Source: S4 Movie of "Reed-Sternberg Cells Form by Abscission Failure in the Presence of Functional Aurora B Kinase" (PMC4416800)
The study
Classical Hodgkin lymphoma cell lines contain many small mononucleated cells and a minority of large mononucleated (Hodgkin) or multinucleated (Reed-Sternberg) cells. The authors use these human lines, in culture, to ask where the large cells come from, partly by filming small cells as they go through mitosis.

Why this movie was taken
It is one of a set of long recordings that follow individual small mononucleated cells of the KMH2 line and document the different fates seen. The cells are untreated and carry no fluorescent marker. The image is a single panel of differential interference contrast (DIC, grey; relief shows cell outlines and internal texture, not a specific molecule), taken with a 63x objective. The printed clock is hours:minutes:seconds, with zero at anaphase; it runs from -00:12:30 to 28:57:30. The paper gives intervals of 2.5 or 0.5 min; the clock and frame count fit 2.5 min per frame, but many frames may be duplicates. No scale is given for the movie.

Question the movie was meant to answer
What becomes of a small mononucleated cell and its products during mitosis and over the following day or so?

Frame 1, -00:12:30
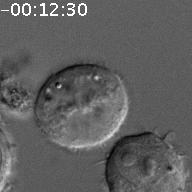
The KMH2 cell in the centre is in mitosis, probably at metaphase, about twelve minutes before it separates its chromosomes. It has rounded up, no nuclear envelope or nucleolus can be made out, and a ragged band across its middle fits chromosomes gathered on a plate. The smoother cytoplasm beside the band is probably spindle territory, since spindles generally exclude organelles, and the refractile droplets or vesicles do lie near the cortex. Microtubules themselves are not resolved.

The partly visible neighbour toward the lower right gives the interphase comparison: it keeps a nucleus with large, prominent nucleoli, typical of Hodgkin lines, and its surface carries fine projections and a bleb. The granular body on the other side is probably a dying cell or its remains.

Normally, once every kinetochore is attached, the checkpoint releases the anaphase-promoting complex, sister chromatids part, and an actomyosin ring cleaves the cell; the last midbody bridge is then cut by abscission. A large or multinucleated cell could arise if cleavage fails, if daughters rejoin, if a cell replicates without dividing, or if separate cells fuse. Following one mother and her products for over a day can distinguish these routes, or show ordinary division or death. Nothing yet indicates which will occur.

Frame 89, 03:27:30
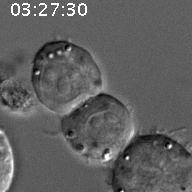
The mother has divided, so cleavage did not fail outright. Her furrow closes very fast: she is still one sphere 2.5 minutes before anaphase, and two cells with a narrow contact lie in her place 2.5 minutes after it. Their axis is perpendicular to the earlier band, which supports reading it as the metaphase plate. The upper daughter's outer pole blebs strongly until about 12 minutes, probably as the contracting cortex releases pressure, while her sister stays smooth. By 27 minutes both are round, mononucleated and of similar size, and nuclear outlines are returning as the envelopes re-form. Nucleoli become distinct over the next two hours or so, fitting renewed ribosomal RNA transcription in G1. Both daughters received refractile droplets, which keep shifting around the nuclei.

The sisters have not moved apart. Their narrow contact broadens within the first hour into a flattened interface, with a boundary still visible. Adhesion could hold them, but so could an uncut midbody bridge. A thin, frayed strand beside the junction at 01:17, and later small protrusions there, could be a midbody remnant, retraction fibres or membrane ruffles. DIC cannot show whether their cytoplasm is continuous, so completed abscission is unproven and later rejoining remains possible. The lower daughter also abuts the unrelated neighbour, with no sign of merging.

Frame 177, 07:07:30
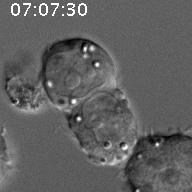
The daughters are probably growing through G1 as a linked pair; neither has left, and they have not merged. Both nuclei now fill more of their cells, most clearly in the lower daughter, whose small oval nucleus has become broad and indented. Continued nuclear import and chromatin decondensation would produce this, although flattening or a different focal plane may exaggerate it. The upper daughter shows a prominent round nucleolus, fitting active ribosome production.

Both cells repeatedly change shape, ruffle and reposition their droplets, so the cortex and internal transport remain active. Their contact narrows around five to six hours, then flattens broadly again, with the lower nucleus now pressed close to it. Staying together through this movement suggests that something holds them, perhaps a persistent midbody bridge, but adhesion alone would explain it too. The boundary is still traceable, so this renewed contact is not evidence of fusion. The neighbour and the granular body also remain separate.

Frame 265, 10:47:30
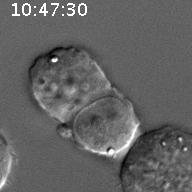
The sisters stay together as two mononucleated cells and press closer, making this the stage where rejoining would be hardest to recognise. The notch between them opens and shallows repeatedly; by 10:07 one flank runs almost smoothly from cell to cell, and at 10:47 the border is faint beside the lower nuclear envelope. Tight adhesion, cortical tension or early membrane opening could all produce this, and DIC cannot show whether cytoplasm is shared. Droplets gather at the junction around nine hours, but none can be followed across it.

Both nuclei remain large with nucleoli, fitting continued interphase growth; whether DNA replication has begun is unknown. The lower nucleus becomes smooth and nearly fills its cell, so its earlier indentation was a passing deformation or a focal effect rather than lasting lobation. A small bleb at the junction suggests local cortical activity, although a midbody remnant is possible. The neighbour still touches without merging, while the granular body has left the field or focus.

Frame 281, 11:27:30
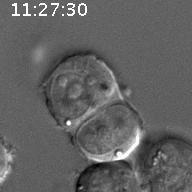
The sisters continue to press together and relax, and their smooth joint outline is still reversible. At 11:07 one flank runs unbroken from cell to cell and the border fades, yet ten minutes later the notch and a boundary line are back, so that smoothing did not mark complete fusion. By 11:27 the flank has nearly straightened again, leaving only a narrow band between the nuclei. That band could be two apposed cortices with thin cytoplasm, or a partly opened junction. Droplets in the upper daughter collect beside the border, but none is seen to cross.

Both nuclei remain separate and in interphase. The upper nucleus now shows a clear envelope and several nucleoli close to the interface, though refocusing may contribute. The lower nucleus flattens and briefly indents at 11:17, then rounds out, probably deforming under cell-shape changes. The earlier bleb at the junction is gone by 11:07, favouring a passing protrusion. Another neighbour now abuts the lower daughter without visible merging, so contact alone has not produced fusion.

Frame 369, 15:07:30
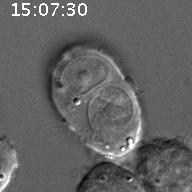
The sisters have rearranged from an end-to-end pair into one compact oval, their closest embrace so far, but their border disappears from view only at the very end. Until about 13:57 they still flex as two bodies: a notch remains, the upper daughter ruffles at 13:17, and a bleb sits beside the junction at 13:57. By 14:27 the outline is tightening, and by 15:07 the notch is nearly lost, with the lower nucleus lying more alongside the upper one.

At 14:57 a pale seam still runs from between the nuclei to a notch on one flank, so the sisters were separate ten minutes before the interval ends. At 15:07 the cytoplasm beside the lower nucleus looks continuous with the upper daughter's, as an opened or widened bridge would produce. But a small kink persists on one flank, and a faint line runs from the lower nucleus to the opposite surface, so the upper daughter may simply be draped over her sister with a tilted interface. No droplet is clearly seen to cross.

Both nuclei stay separate and in interphase; creases within the lower one probably reflect envelope folding. Unrelated cells touch the pair without merging.

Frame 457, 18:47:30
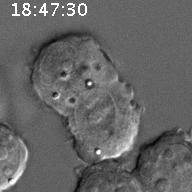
The sisters reopen from the compact oval into two lobes, so that shape was a reversible embrace and not completed rejoining. A border is back by 15:12, only five minutes after it was lost, and at 15:47 it clearly passes between the nuclei. This favours the earlier alternative that the upper daughter was draped over her sister. A band still separates the two at 16:57, and notches mark both flanks at 17:37, while small blebs and ruffles along the lower daughter show an active cortex.

From 18:07 the border comes and goes. It is hard to follow at 18:07, but at 18:27 notches on both flanks and a pale band mark the waist. At 18:47 no line is clear there, where the lower nucleus now lies. An opening junction could explain this, but a tilted interface or a focal plane nearer the surface is more likely, since the border was visible twenty minutes earlier and the upper nucleus is also faint. More droplets appear in the upper daughter and fewer in the lower. Transfer is possible, but refocusing could do the same, and no crossing is seen.

Both cells probably remain in interphase, with no sign of mitotic rounding. Their persistent pairing still fits either a retained bridge or adhesion.

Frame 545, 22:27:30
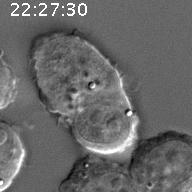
The sisters again close up and part, so their missing border at 18:47 did not mark complete fusion. They flatten together until about 19:57, then narrow at the waist, and by 21:17 a cleft and border line run between the two nuclei. Their boundary then fades once more: by 22:27 one flank is nearly straight from cell to cell, while the other keeps a ruffled notch.

Droplets gather at the junction and at 20:37 lie in a row from the waist into the lower daughter. At 21:47 two sit on the lower daughter's side of the waist, between the nuclei. Passage through an open bridge would explain this, but overlap or the lower daughter's own droplets coming into focus could too, and no single crossing can be followed.

Both nuclei stay separate, large and nucleolated, best seen at 21:47, so neither cell has entered mitosis; they are probably in S or G2. Staying together through repeated partial separation does not by itself show a tether: in another film of this study, two KMH2 sisters recorded as dividing successfully also remain in contact for a day and a half. Adhesion and a retained bridge therefore both remain open.

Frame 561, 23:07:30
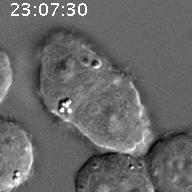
The sisters draw into a broad, compact oval again, with their cytoplasm seemingly continuous between the nuclei, but full rejoining is still unproven. The flank that was nearly straight at 22:27 is stepped again at 22:37, and the opposite notch shallows, so the cortex is still remodelling at the waist. A slight kink and faint curved lines remain there at 23:07. They could mark a residual border, or organelles and cytoskeleton bent around the lower nucleus.

Droplets move quickly through this zone. At 22:37–22:47 several lie against the upper edge of the lower nucleus; by 23:07 most cluster at one flank of the waist and two lie in the upper daughter. An open bridge would permit this mixing, but the upper daughter could also be carrying her own droplets over her sister.

The lower nucleus keeps its envelope and a large round nucleolus through 22:57, consistent with interphase. Both become indistinct at 23:07 as the cell broadens and its far end ruffles. That could be a focal change or, less securely, early prophase, since no condensed chromosomes are visible.

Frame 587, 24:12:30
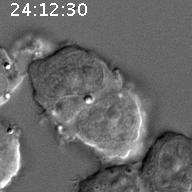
The sisters are still an interphase pair, which removes the early-prophase possibility raised at 23:07. The lower nucleus again shows its envelope and nucleoli by 23:17, and at 24:12 both nuclei have clear envelopes. The upper one lies broad and flattened across its cell, probably deformed by crowding and cortical tension.

Their border returns almost at once. By 23:12, five minutes after they looked most nearly merged, a pale seam crosses the waist between the nuclei, and it is clear again at 23:57. The smooth oval was therefore probably a close embrace with its interface tilted or out of focus, and full fusion is unlikely, although a narrow opening cannot be excluded. The pair also loosens: one flank regains a notch by 24:02, with a ruffle beside it at 24:12. Two curved lines lie between the nuclei at 24:12, probably the underside of the upper nucleus and, nearer the lower nucleus, the sister boundary.

The droplet cluster at the opposite flank thins within 20 minutes, while other droplets spread across the waist and one lies over the lower daughter at 23:57, consistent with active transport. Overlap of the two cells could place them there, and no crossing can be followed.

A granular body, probably a dying cell or its remains, now lies between a neighbour and the upper daughter, without visible merging.

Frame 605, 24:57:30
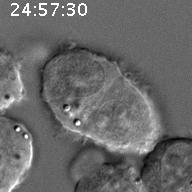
The sisters remain two cells across most or all of their waist. At 24:37–24:42 their boundary can be followed nearly from one flank to the notch on the other. By 24:57 a line runs inward from a kink on one flank and passes between the nuclei. The lower nucleus's envelope lies clearly apart from it, with cytoplasm between, so this line is probably the sister boundary. Toward the opposite flank it is now hard to follow; since it was traceable there a quarter of an hour before, a tilted interface is more likely than a new opening, though a small one cannot be ruled out.

Droplets rearrange within minutes, yet from 24:17 nearly all those in focus stay on the upper daughter's side. That fits transport within one cell better than free mixing, though a narrow bridge could still restrict their passage.

The pair tightens again into a smooth oval as the droplet-side notch, present through 24:47, is lost by 24:57. Both nuclei remain in interphase. The granular body beside the upper daughter has passed out of focus again, without merging.

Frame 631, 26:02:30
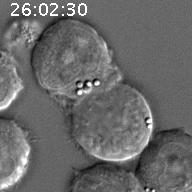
The lower daughter enters mitosis about a day after her own birth, while the upper one still appears to be in interphase or at most prophase. The lower nucleus keeps its envelope and a nucleolus at 25:32, but by 25:37 neither can be made out and the cytoplasm looks evenly granular. By 25:52 she has become a smooth sphere, as CDK1-driven envelope breakdown and a stiffening actomyosin cortex would produce. She is probably in prometaphase: no plate is clear, but a smoother inner region and droplets at the far cortex fit a forming spindle that excludes organelles.

The sisters are visibly separate before she rounds: by 25:07 a continuous border crosses the waist, and at 25:27–25:32 it is straight and sharp between two intact nuclei. Her rounding then opens notches at both ends of that border and turns the oval back into two bodies. The upper daughter rounds somewhat too, but nucleolus-like patches and part of an envelope remain, and her droplets, lined up along the border from 25:27, stay on her side of it. Widely shared cytoplasm would tend to synchronise mitotic entry, so this lag also argues against full fusion; a narrow bridge remains possible.

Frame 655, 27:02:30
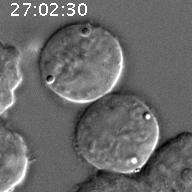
The upper daughter now follows her sister into mitosis, about an hour later, so the pair are two separately cycling cells. Her nucleus still has an envelope at 26:22. At 26:32 she is rounding, with a nucleolus amid coarse texture that fits late prophase, and by 26:42 neither envelope nor nucleolus can be made out. By 27:02 a ragged dark-and-light mass, probably chromosomes, lies beside a smooth zone that fits a growing spindle, so she is probably in prometaphase.

The lower daughter has stayed round for over an hour without a convincing plate or anaphase. Short strands, probably chromosome arms, border a smooth region at 26:22 and are still scattered at 27:02. Unattached kinetochores may be keeping the checkpoint on, although an obliquely viewed plate could look similar.

Rounding withdraws the ruffled skirt between the sisters and reduces their broad interface to a small contact. The hour's lag and this clean boundary argue strongly against fusion, though a thin midbody bridge out of focus could remain.

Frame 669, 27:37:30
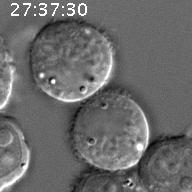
Both sisters remain held in mitosis, neither having started anaphase. The lower has now been round for about an hour and three-quarters and the upper for nearly an hour. In the lower daughter, short strands that are probably chromosome arms border a broad smooth zone at 27:37, much as they did at 27:02; no convincing plate forms between. The upper daughter likewise keeps coarse texture on one side of a smooth zone. The simplest reading is that unattached or poorly tensioned kinetochores keep the checkpoint on, so cyclin B and securin are not destroyed.

In both cells the smooth zone lies toward the sister, with the chromosomes beyond it. This could be an off-centre spindle or, more speculatively, a monopolar one, but a tilted plate remains possible.

Droplets move around the periphery without visibly crossing the small contact, and fine projections cover both cortices. The sisters still touch, yet no bridge is visible, so what holds them remains unresolved.

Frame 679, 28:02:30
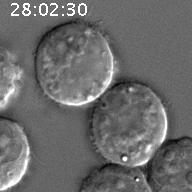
Both sisters are still held before anaphase: neither has elongated or formed a furrow, after more than two hours of rounding in the lower daughter and about an hour and a quarter or more in the upper. The delay still fits an active spindle checkpoint, though DIC cannot show which kinetochores are unattached.

The lower daughter's parallel strands, clearest at 27:42, give way by 28:02 to a coarse crescent around a smooth centre. Chromosomes partly encircling a spindle could produce this, as could organelles excluded from it or a change of focus or tilt. The upper daughter has a clearer asymmetry: by 27:57–28:02 a ragged, slanting border, probably chromosome arms, separates coarse texture from a smooth zone facing her sister. An off-centre or monopolar spindle remains possible.

The sisters keep a small contact with a clear boundary, and no bridge is seen. Whether they will divide or slip out of mitosis undivided is still open.

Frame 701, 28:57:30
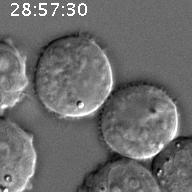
Both sisters end the recording still in mitosis, with no elongation, furrow or re-formed nucleus. The lower has now been round for about three hours and the upper for well over two, so neither division nor slippage has been reached.

The lower daughter's strands, probably chromosome arms, keep rearranging: her smooth zone is central at 28:27, but by 28:47–28:57 it faces her sister behind a ragged, slanting border. The earlier crescent was therefore transient; chromosome movement, spindle rotation or refocusing could all produce this. The upper daughter keeps coarse, scattered texture beside her own smooth zone. That texture does not prove failed congression, since another KMH2 cell filmed in this study shows similar scattered strands 12 minutes before anaphase and still divides. The length of the delay, more than the texture, suggests that the checkpoint is still active. Long illumination could contribute; in other human cells strong blue light slows chromosome alignment and prolongs mitosis [PMC10620154].

The small contact persists with a clear boundary and no visible bridge. One mother thus produced two mononucleated daughters that embraced and parted repeatedly without lasting fusion, then entered mitosis an hour apart. Each has regrown to about her mother's mitotic diameter and no larger. No large or multinucleated cell forms here, though either arrested daughter could still become one after slippage. Whether abscission was completed remains unresolved.

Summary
A dividing cell must separate its chromosomes, cleave, then cut the last midbody bridge. The KMH2 mother does the first two: she is probably at metaphase at -00:12:30, is still one sphere 2.5 minutes before anaphase, and is two cells by 2.5 minutes after it. Nuclear outlines return by 27 minutes, and nucleoli become distinct over the next two hours or so. The sisters then grow through interphase for about a day without parting. They repeatedly flatten together and loosen; compact ovals near 15:07 and 23:07 look almost merged, but a border is visible again within five minutes each time. A continuous border separates them by 25:07. The lower daughter loses her nuclear envelope by 25:37 and is round by 25:52; the upper follows by about 26:42. Both become spheres of about their mother's mitotic diameter. Neither reaches anaphase by 28:57, after more than three and two hours respectively. Unattached kinetochores probably keep the spindle checkpoint active, though DIC cannot show this.

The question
The movie answers it partly. This small cell divides into two mononucleated daughters that stay paired but show no lasting fusion; both re-enter mitosis and stall there. The frames at 23:07 (closest apparent merging), 25:27 (clear border between two intact nuclei), 26:02 (one daughter round, the other still with nuclear features) and 28:57 (two separate mitotic spheres) show this best. In the study's film of a KMH2 cell that does rejoin, the sisters collapse into one smooth binucleated body within about a quarter of an hour and do not part again; nothing like that happens here. The hour's lag also argues against widely shared cytoplasm. No large or multinucleated cell forms, so the movie does not demonstrate how Reed-Sternberg cells arise. It cannot exclude a thin uncut bridge, and recording ends before either daughter divides, slips out of mitosis or dies.

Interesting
1. Both sisters stall before anaphase. The study's film of a successful division shows something similar: one daughter rounds near 28 hours and is still round at nearly 36, while her sister stays in interphase. The stall therefore need not follow from pairing or an inherited defect; a line-wide mitotic weakness or cumulative light damage could explain both, since strong blue light prolongs mitosis in other human cells [PMC10620154]. The delay is clear; its cause and the spindle geometry are uncertain. Film labelled histone, tubulin and centrin under low light, add an MPS1 inhibitor to test checkpoint dependence, and compare cells imaged only late.

2. The sisters pair for a day, but so do the sisters in that successful division, which stay side by side without forming a smooth common outline in the frames examined. Pairing alone is therefore weak evidence for a bridge; the repeated close embrace is what may distinguish this pair. Photoactivate a cytoplasmic protein in one daughter to test exchange, and label midbody and ESCRT-III proteins.

3. Most of the upper daughter's in-focus droplets gather beside the junction before mitosis (26:02). They might mark a centrosome turned toward her sister, as occurs at lymphocyte synapses. This is speculative; crowding could do the same. Co-label lipid and centrosomes, then depolymerise microtubules.

